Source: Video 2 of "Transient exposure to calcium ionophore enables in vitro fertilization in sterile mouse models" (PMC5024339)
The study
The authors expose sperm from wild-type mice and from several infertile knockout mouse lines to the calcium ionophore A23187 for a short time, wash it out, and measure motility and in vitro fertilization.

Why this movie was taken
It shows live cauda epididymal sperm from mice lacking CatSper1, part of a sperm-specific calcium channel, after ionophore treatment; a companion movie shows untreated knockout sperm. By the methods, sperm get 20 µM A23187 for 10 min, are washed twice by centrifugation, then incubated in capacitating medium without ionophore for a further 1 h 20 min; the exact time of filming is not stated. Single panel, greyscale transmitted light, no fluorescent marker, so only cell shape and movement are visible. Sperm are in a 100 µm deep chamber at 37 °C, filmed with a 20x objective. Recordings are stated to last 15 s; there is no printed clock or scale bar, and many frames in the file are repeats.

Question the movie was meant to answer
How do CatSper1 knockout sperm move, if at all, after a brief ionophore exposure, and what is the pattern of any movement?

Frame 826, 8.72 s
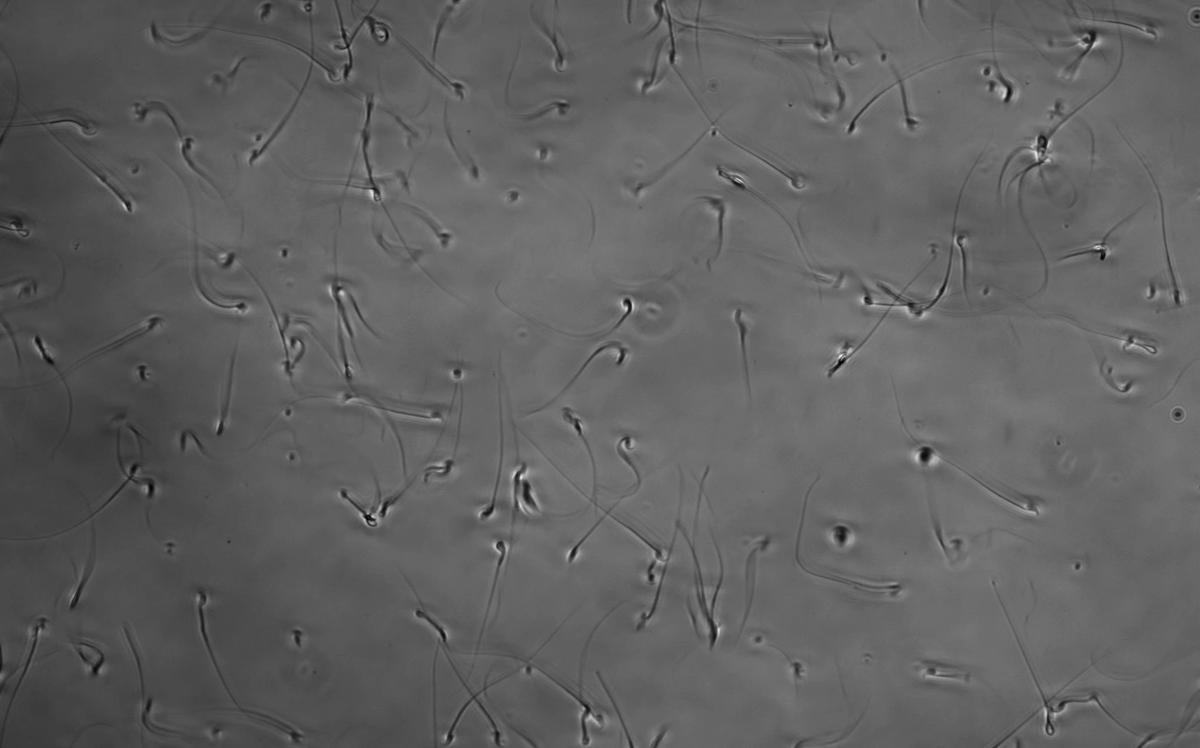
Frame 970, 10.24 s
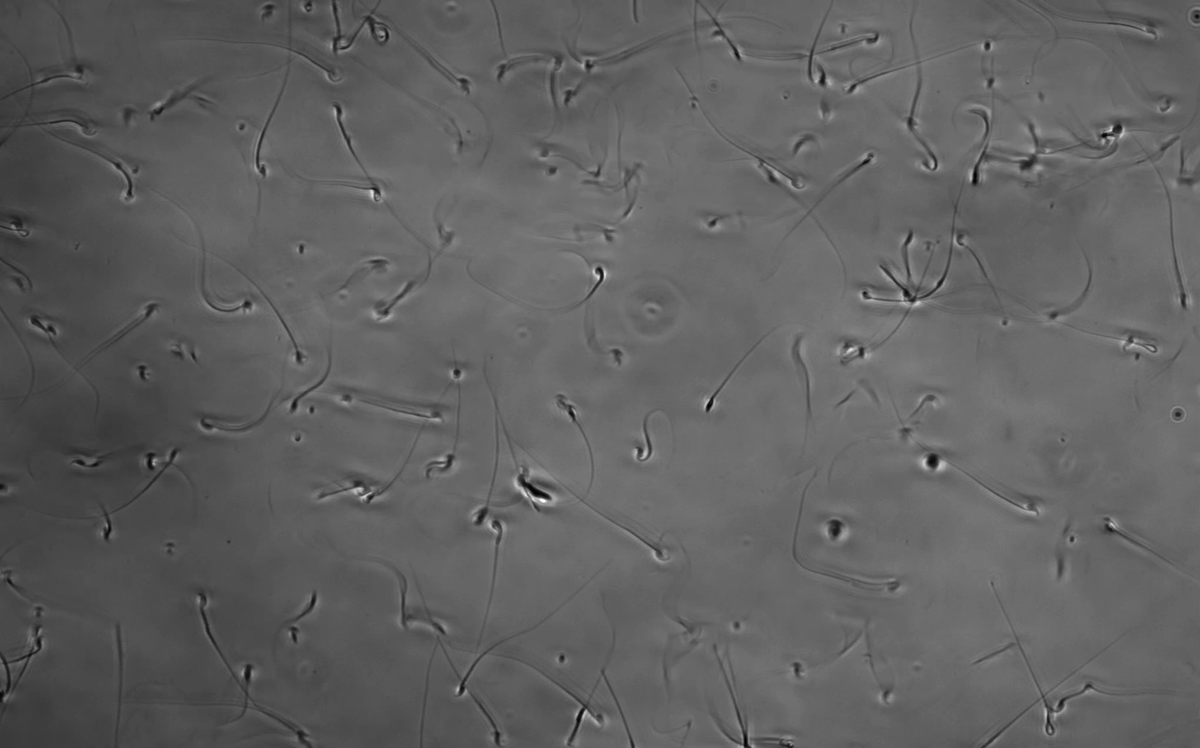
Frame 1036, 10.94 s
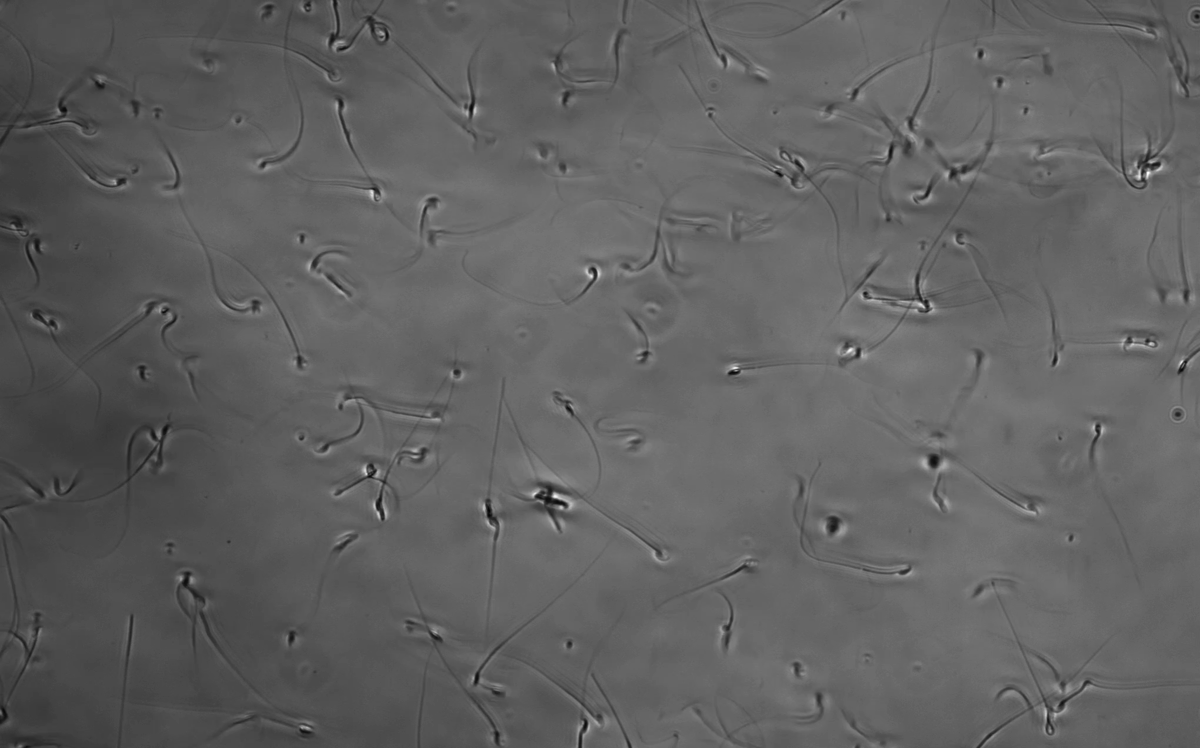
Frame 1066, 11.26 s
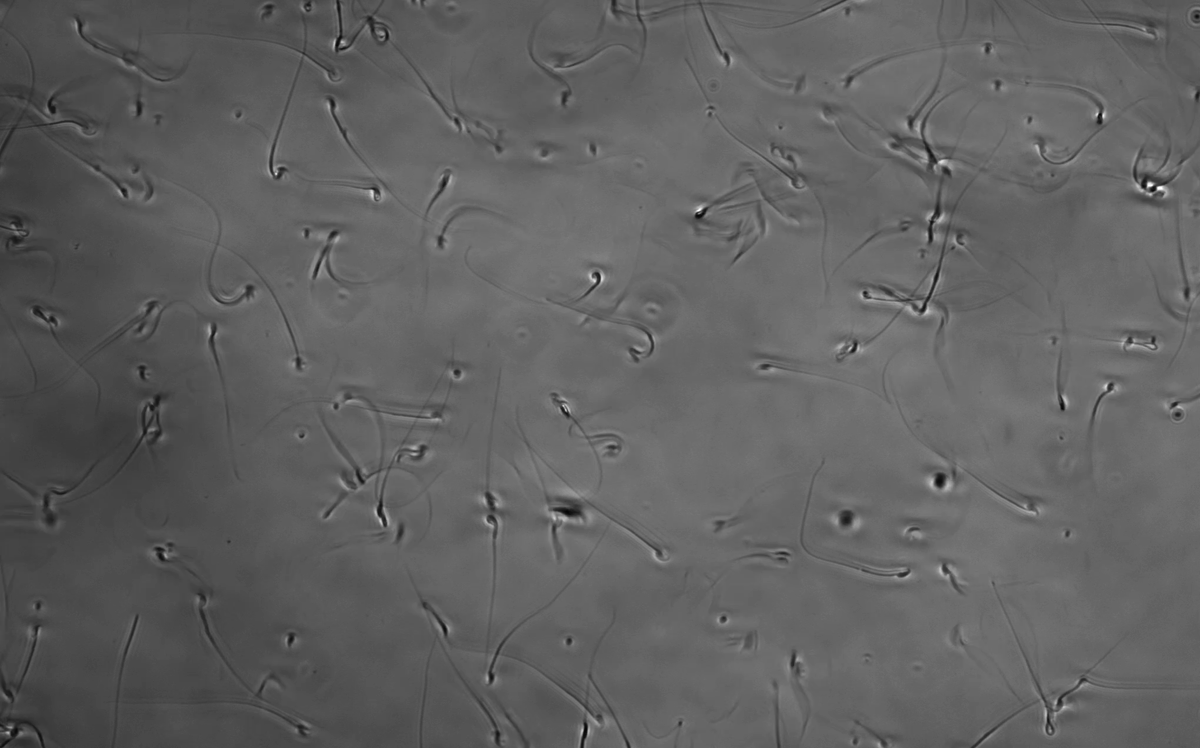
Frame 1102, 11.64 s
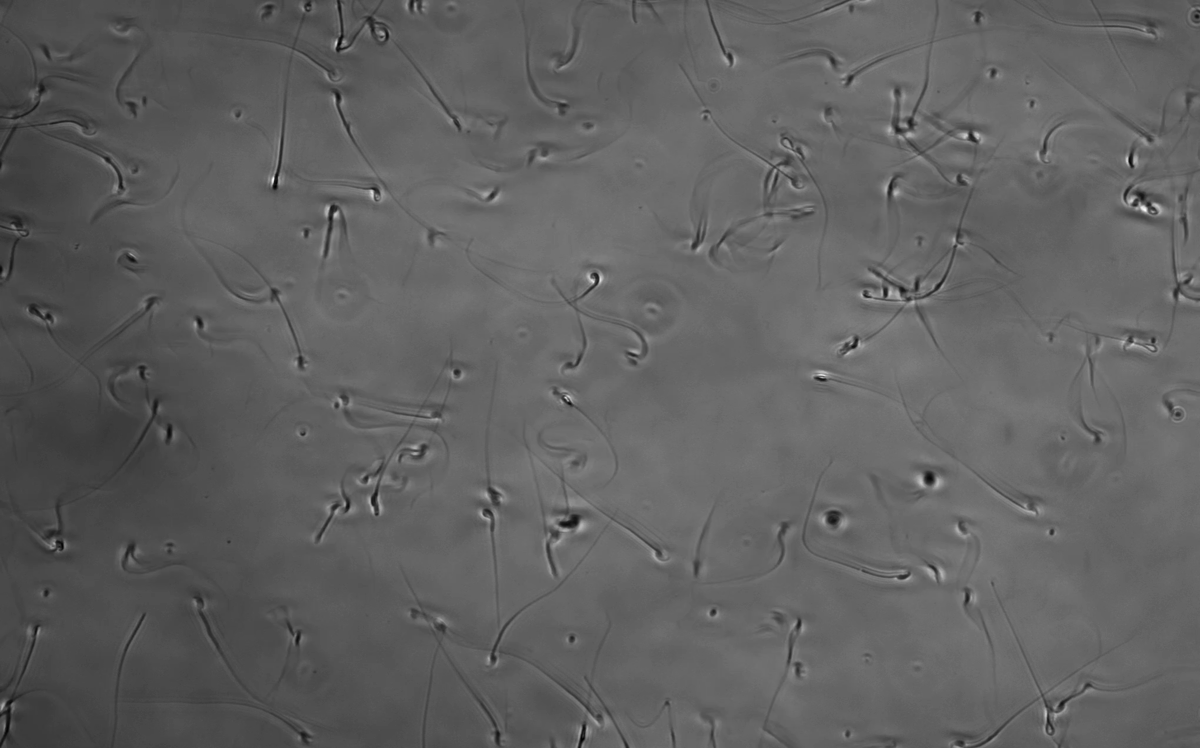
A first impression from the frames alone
A sperm travels tail-first for about 6 s along a smooth curve, with its tail leading and turning like a steering end. Seen: probably one cell, in successive views, keeps its head at the trailing end. Its course runs first one way, then sideways, then back down, turning through more than a right angle while the flagellum stays only gently curved. No partner is clearly visible at the leading tip. Established: mammalian sperm normally send waves from base to tip and push the head forward, whereas some other flagellates and some invertebrate sperm can reverse. Inference: a hidden swimmer may tow it by the tail, or its faint distal tail may generate reversed or tip-started waves. Calcium-dependent wave reversal in a mouse sperm would be unexpected. Towing remains the simpler explanation.

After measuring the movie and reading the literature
A mouse sperm travels tail-first for seconds
In a crowded film of ionophore-treated mouse sperm lacking CatSper1, one gently curved sperm really does travel tail-first along a turning path for over six seconds; what drives it is untested, with pulling by neighbours' tails the likeliest cause and self-driven reversal not excluded.

What moves this cell could not be tested: about 11.6 distinct, blended images per second cannot show wave direction, and there is no focus sweep. What follows concerns 1 cell in 1 movie.

Mouse sperm normally push their head in front of a beating tail (established). In this crowded field of ionophore-treated CatSper1-null sperm, one nearly straight cell does the opposite. In the images around it from frame 565 to 1411, the head and thick midpiece trail and the thin tail leads. Between frames 805 and 1384 the head travels 669 px in 6.1 s, turning from up-right to straight down. The midpiece points within 45 degrees of travel in 61 of 79 scored frames; most of the other 18 fall at pauses, pivots or crossings. The head runs near its own tail line in 4 of 5 segments. An independent tracker linked the same head in 170 of 174 images. The observation is real, and starts earlier than the reader said: the cell was already creeping tail-first during the first seven seconds.

Bulk flow is an unlikely cause. Field drift is below 1 px/s and neighbouring bodies barely move; one loose dot near the start moves at 30 px/s in another direction.

Motion comes in bursts. In three windows live tails appear to touch its leading tip: a beating complex at 712-763, a swimmer's tail at 853, looping tails at 1030-1078. This suits a weakly motile sperm snagged by successive neighbours. But contacts may be crossings at different depths, and one measurement speaks against towing: head-like spots are no nearer the tip than random points (median 50 against 48 px), only 3 of 31 frames have a swimmer's head within 40 px, and in 862-934, at about 95-155 px/s, none is within 68 px. A head towing at the tip is excluded there; a faint tail-to-tail link is not. Self-driven reversal survives, but no travelling wave was seen.

Other movies give no confirmed second case: 0 of 15 scored tracks in the untreated control, and none among the 3 viewed of 12 flagged in the treated Slo3 movie. One cell supports no link to ionophore or genotype.

The paper uses this film only for hyperactivation; the passages read, Figure 2 and the supplement do not mention tail-first movement. Reversible attachment between mouse sperm is published (PMC4354980), and tail-first swimming is known in Drosophila (PMC3098850). My judgement: snagging about 55%, reversal 17-20%, local stirring 15%. It is a curious, probably mechanical, single event.

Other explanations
1) Self-propelled reversed beating (tip-started or tip-to-base waves), about 20%. FOR: no head at the tip in the fastest straight stretch or at 1192-1207, smooth gliding along the body axis, steering-like distal bends at 1216-1345. AGAINST: no travelling wave was seen; direction of waves cannot be read at about 11.6 blended images/s; the tail is nearly straight at up to about 150 px/s; bursts begin near contacts; 1 cell only. 2) Local stirring by nearby hyperactive sperm, about 15%, perhaps contributing. FOR: a loose dot near the start moved 29.7 px/s. AGAINST: it moved down-right while the cell moved up-right, and stirring does not explain alignment with the tail. 3) Bulk flow or stage drift, about 3%. AGAINST: field drift 0 to -0.9 px/s; two dark bodies by the path 3.7 and 1.5 px/s, a fixed ring 0.3 px/s, though some may be stuck to glass. 4) Identity error, about 2%: continuous head in the images and independent auto-link. Remainder, about 5%: unknown.

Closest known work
Nearest opened paper: PMC4354980 (Babcock 2014; abstract and passages): free-swimming mouse sperm reversibly tether to surfaces and to each other in duos or trios that alter paths. Same: mouse, transient attachment. Left as new: one sperm travelling tail-first, not described in the passages read. PMC3098850 (Kottgen 2011; passages): Drosophila sperm travel tail-first in the female tract, 220 of 222 heads trailing, and the authors say this had not been reported in any other species. Same geometry; different animal, in vivo, self-driven. PMC9536576 (Trypanosoma tip-to-base waves; not opened, abstract opening). Searches for backward or reversed mammalian sperm and entangled mouse sperm tails gave no matching mouse report, but cover only openly licensed titles and abstracts.

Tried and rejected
A head fixed at the leading tip as a constant tow: a head-scale spot is within 20 px of the tip in 2 of 31 frames, and both (796, 1369) are stationary objects; median 50 px versus 48 px for random points. A tail-to-tail link is untested by this measure. Flow or drift: rejected from field drift and nearby particles, with the caveat that some references may be stuck. Automatic count of tail-first movers: it finds the target (positive control) but most flags are false. In Movie 2, two other flagged crowded cases viewed were not lone tail-first cells; the three other flags of the later run were not viewed. In Movie 4 the three viewed were not. Flags before drift correction were slow field drift in Movie 1 and probably largely so in Movie 4. One batch run returned nothing and was repeated per movie for two movies only.

